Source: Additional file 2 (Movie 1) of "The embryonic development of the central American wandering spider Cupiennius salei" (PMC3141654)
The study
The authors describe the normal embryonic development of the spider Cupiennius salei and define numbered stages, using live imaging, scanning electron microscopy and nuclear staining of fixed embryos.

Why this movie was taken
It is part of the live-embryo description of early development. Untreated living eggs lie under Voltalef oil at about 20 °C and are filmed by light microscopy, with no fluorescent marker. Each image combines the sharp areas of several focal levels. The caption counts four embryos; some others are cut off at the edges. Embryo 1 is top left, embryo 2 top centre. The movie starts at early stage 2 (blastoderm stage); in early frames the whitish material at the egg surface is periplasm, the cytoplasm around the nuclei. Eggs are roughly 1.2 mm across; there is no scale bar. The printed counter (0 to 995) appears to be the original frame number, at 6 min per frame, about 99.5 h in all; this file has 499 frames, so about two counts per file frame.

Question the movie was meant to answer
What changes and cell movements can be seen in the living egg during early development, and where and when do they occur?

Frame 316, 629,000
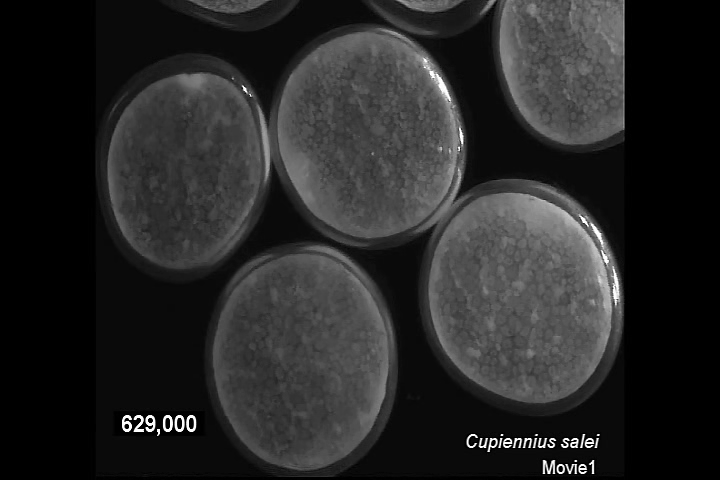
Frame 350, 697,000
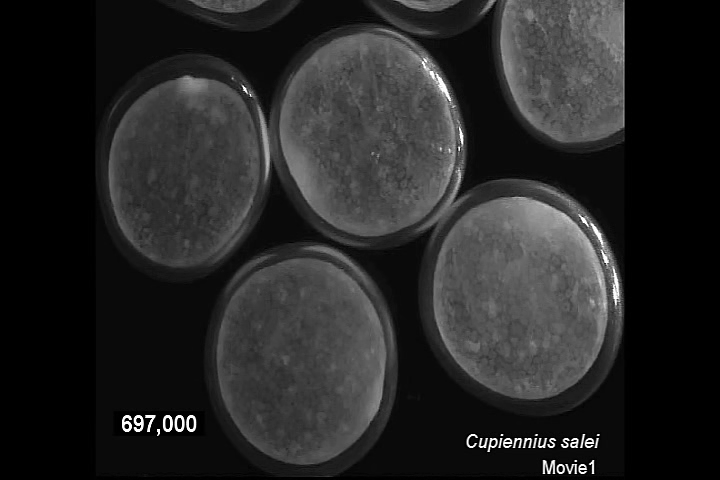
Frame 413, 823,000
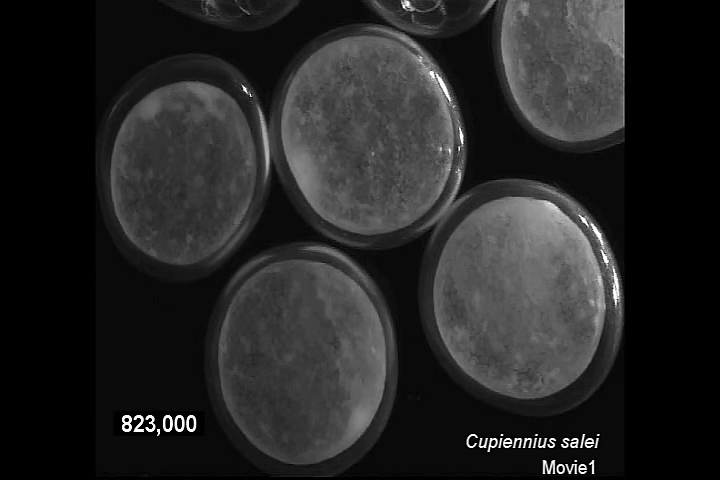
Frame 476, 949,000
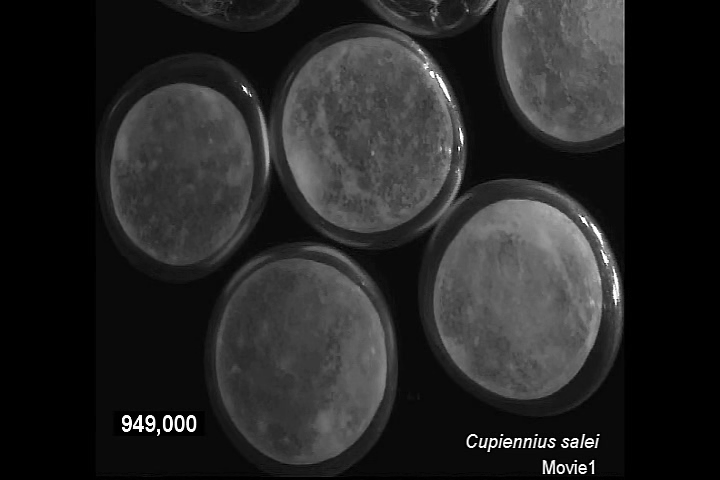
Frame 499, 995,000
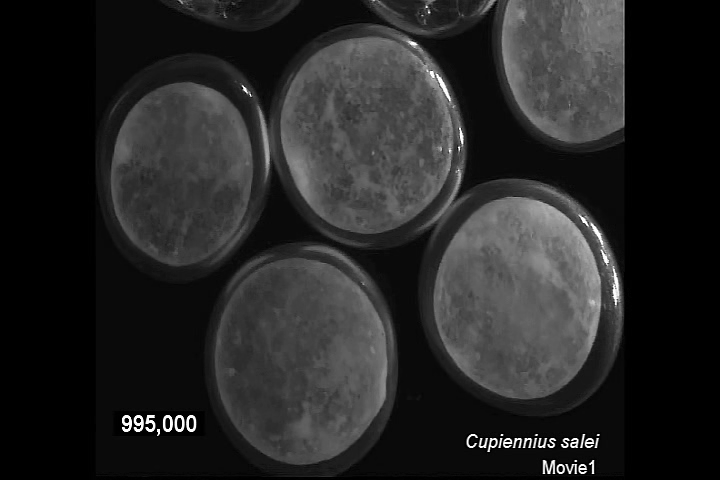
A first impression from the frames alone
A pale band forms ahead of the primary pale area with darker, spotted tissue behind it. Seen: embryo 2 gains an irregular pale strip parallel to its bright flank, separated from it by darker tissue. The lower-right embryo's cap front becomes an oblique pale band that moves inward, and dark spots multiply behind it. Inference: internalised cells may move outward as a dense front and thin behind it, rather than filling the half-egg evenly. An early local opening behind the cumulus is another explanation. Seeing similar bands in two differently oriented embryos makes glare less likely, although depth and cell identity are unseen.

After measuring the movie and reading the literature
Whitish material gathers in a moving band
In two of four living spider eggs a whitish band forms and moves away from the pale area where cells went inside, with spotted, darker tissue left behind it; in one egg the band includes the known migrating cumulus, and in the other it may be inner cells gathering near a border where they stop, though their depth was not measured.

During spider gastrulation, cells that have gone inside leave the primary thickening and crawl beneath the surface. In Cupiennius salei they stop about a quarter of the way round, making a whitish embryonic half and its border, the equator. The cumulus makes the same journey on one side; behind it the tissue later thins into the dorsal field. The authors call the migrated cells uniformly distributed and cite the end of this movie.

What cannot be tested comes first: depth, cell identity and true cell density are not visible here, and the film ends at 99.5 h.

The first reader's pale band is real in 2 of 4 whole eggs. In embryo 2, pale patches join from about file frame 420 into an irregular arc. On a spherical map it is a ridge of 1.24-1.29 against 0.89-1.00 behind it, moving outward 8-14 degrees where surface texture moves 4-6. Its arc score doubles, reaching 0.169 against a shuffled 95th percentile of 0.148; the outer zone stays flat. Tissue behind dims and dark spots increase, but it is darker than the band, not clearly darker than tissue ahead. The null is lenient, since bandless zones sit near its threshold, so growth over time is the better evidence.

The lower-right egg is not an independent copy. Its band contains a compact bright spot that moves about 27 degrees in frames 444-492, at cumulus speed. I read it as the cumulus plus equatorial edge, with early dorsal-field thinning behind, as the paper and a review describe. Embryo 4 also shows dark spots behind its cumulus. Against this, brightness behind the lower-right band did not fall and the spots rose irregularly. Away from the cumulus its band barely beats the null.

So the reader's idea of a dense front with thinning behind rests on one egg of four. Embryo 4 falls steadily outward, and embryo 1 has at most a small bump before its equator. In embryo 2, mesendoderm collecting near its stopping line is my preferred reading at 0.45; dorsal-field opening with an unseen cumulus is close behind, and a surface fold is not excluded. The second movie shows no ring, but its rim would lie at the limb.

The nearest work opened describes deep cells at the rim in other spiders and notes they may have come from the centre. What remains new is one live C. salei egg that appears to depart from 'uniform'. The source's figures of these stages show no labelled rim. Stained deep-cell counts from pole to equator, away from the cumulus, would decide it.

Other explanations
1. Dorsal-field opening also explains embryo 2, its cumulus out of view. For: right stage; holes behind; the cumulus is unaccounted for. Against: no travelling bulge on the visible face. Probability 0.32.
2. Surface wrinkle or condensation of surface cells. For: the strip shares much of the surface drift; depth unmeasured. Against: it grows from patches, moves more than the texture, and has no specular crest. Probability 0.15.
3. Glare, focus-stack or compression artefact. For: sharpness varies (f470 grainy, f499 smooth). Against: growth over about 60 file frames and movement, while glints stay fixed. Probability 0.03.
4. Local internalisation at the rim, as in Latrodectus. For: right time and place. Against: no ingression resolved here; the paper argues against it. Probability 0.05.

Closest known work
Nearest: PMC4618530 (opened). It reports Rempel's chain of deep cells at the germ-disc rim, twist/fkh expression at the rim in Parasteatoda and live ingression at the rim in Latrodectus, and says rim cells could instead have come from the central blastopore. Same: deep cells concentrated at the rim. Left as new: one live C. salei egg in which a pale band assembles and advances, in a species without a dense germ disc.
PMC3141654 (source, opened): same migration and equator; differs in calling the cells uniform.
PMC7128004 (opened, passages): tarantula; gastrulating cells fill the embryonic half to an equator-like rim; no front-loaded rim in the passages read.
PMC9574639 (opened, passages): cumulus reaching the rim and inducing the dorsal field; covers the lower-right egg.
PMC4982120 (search only, not opened): earlier germ-disc condensation.

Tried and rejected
Straight kymographs blurred the oblique band, so sector maps were used. The first ridge tracker failed in embryo 1 by locking onto fixed texture and was replaced by blob tracking. Blob positions before f444 in the lower-right egg, and its az-10 ridge start at 20 degrees, are not relied on. Shuffled-azimuth null added on review: embryo 2 passes modestly, lower-right flanks barely, and bandless zones sit at or just above its threshold. Additional file 3 profiles gave no ring. The cut-off upper-right egg has no readable pole and was not counted.

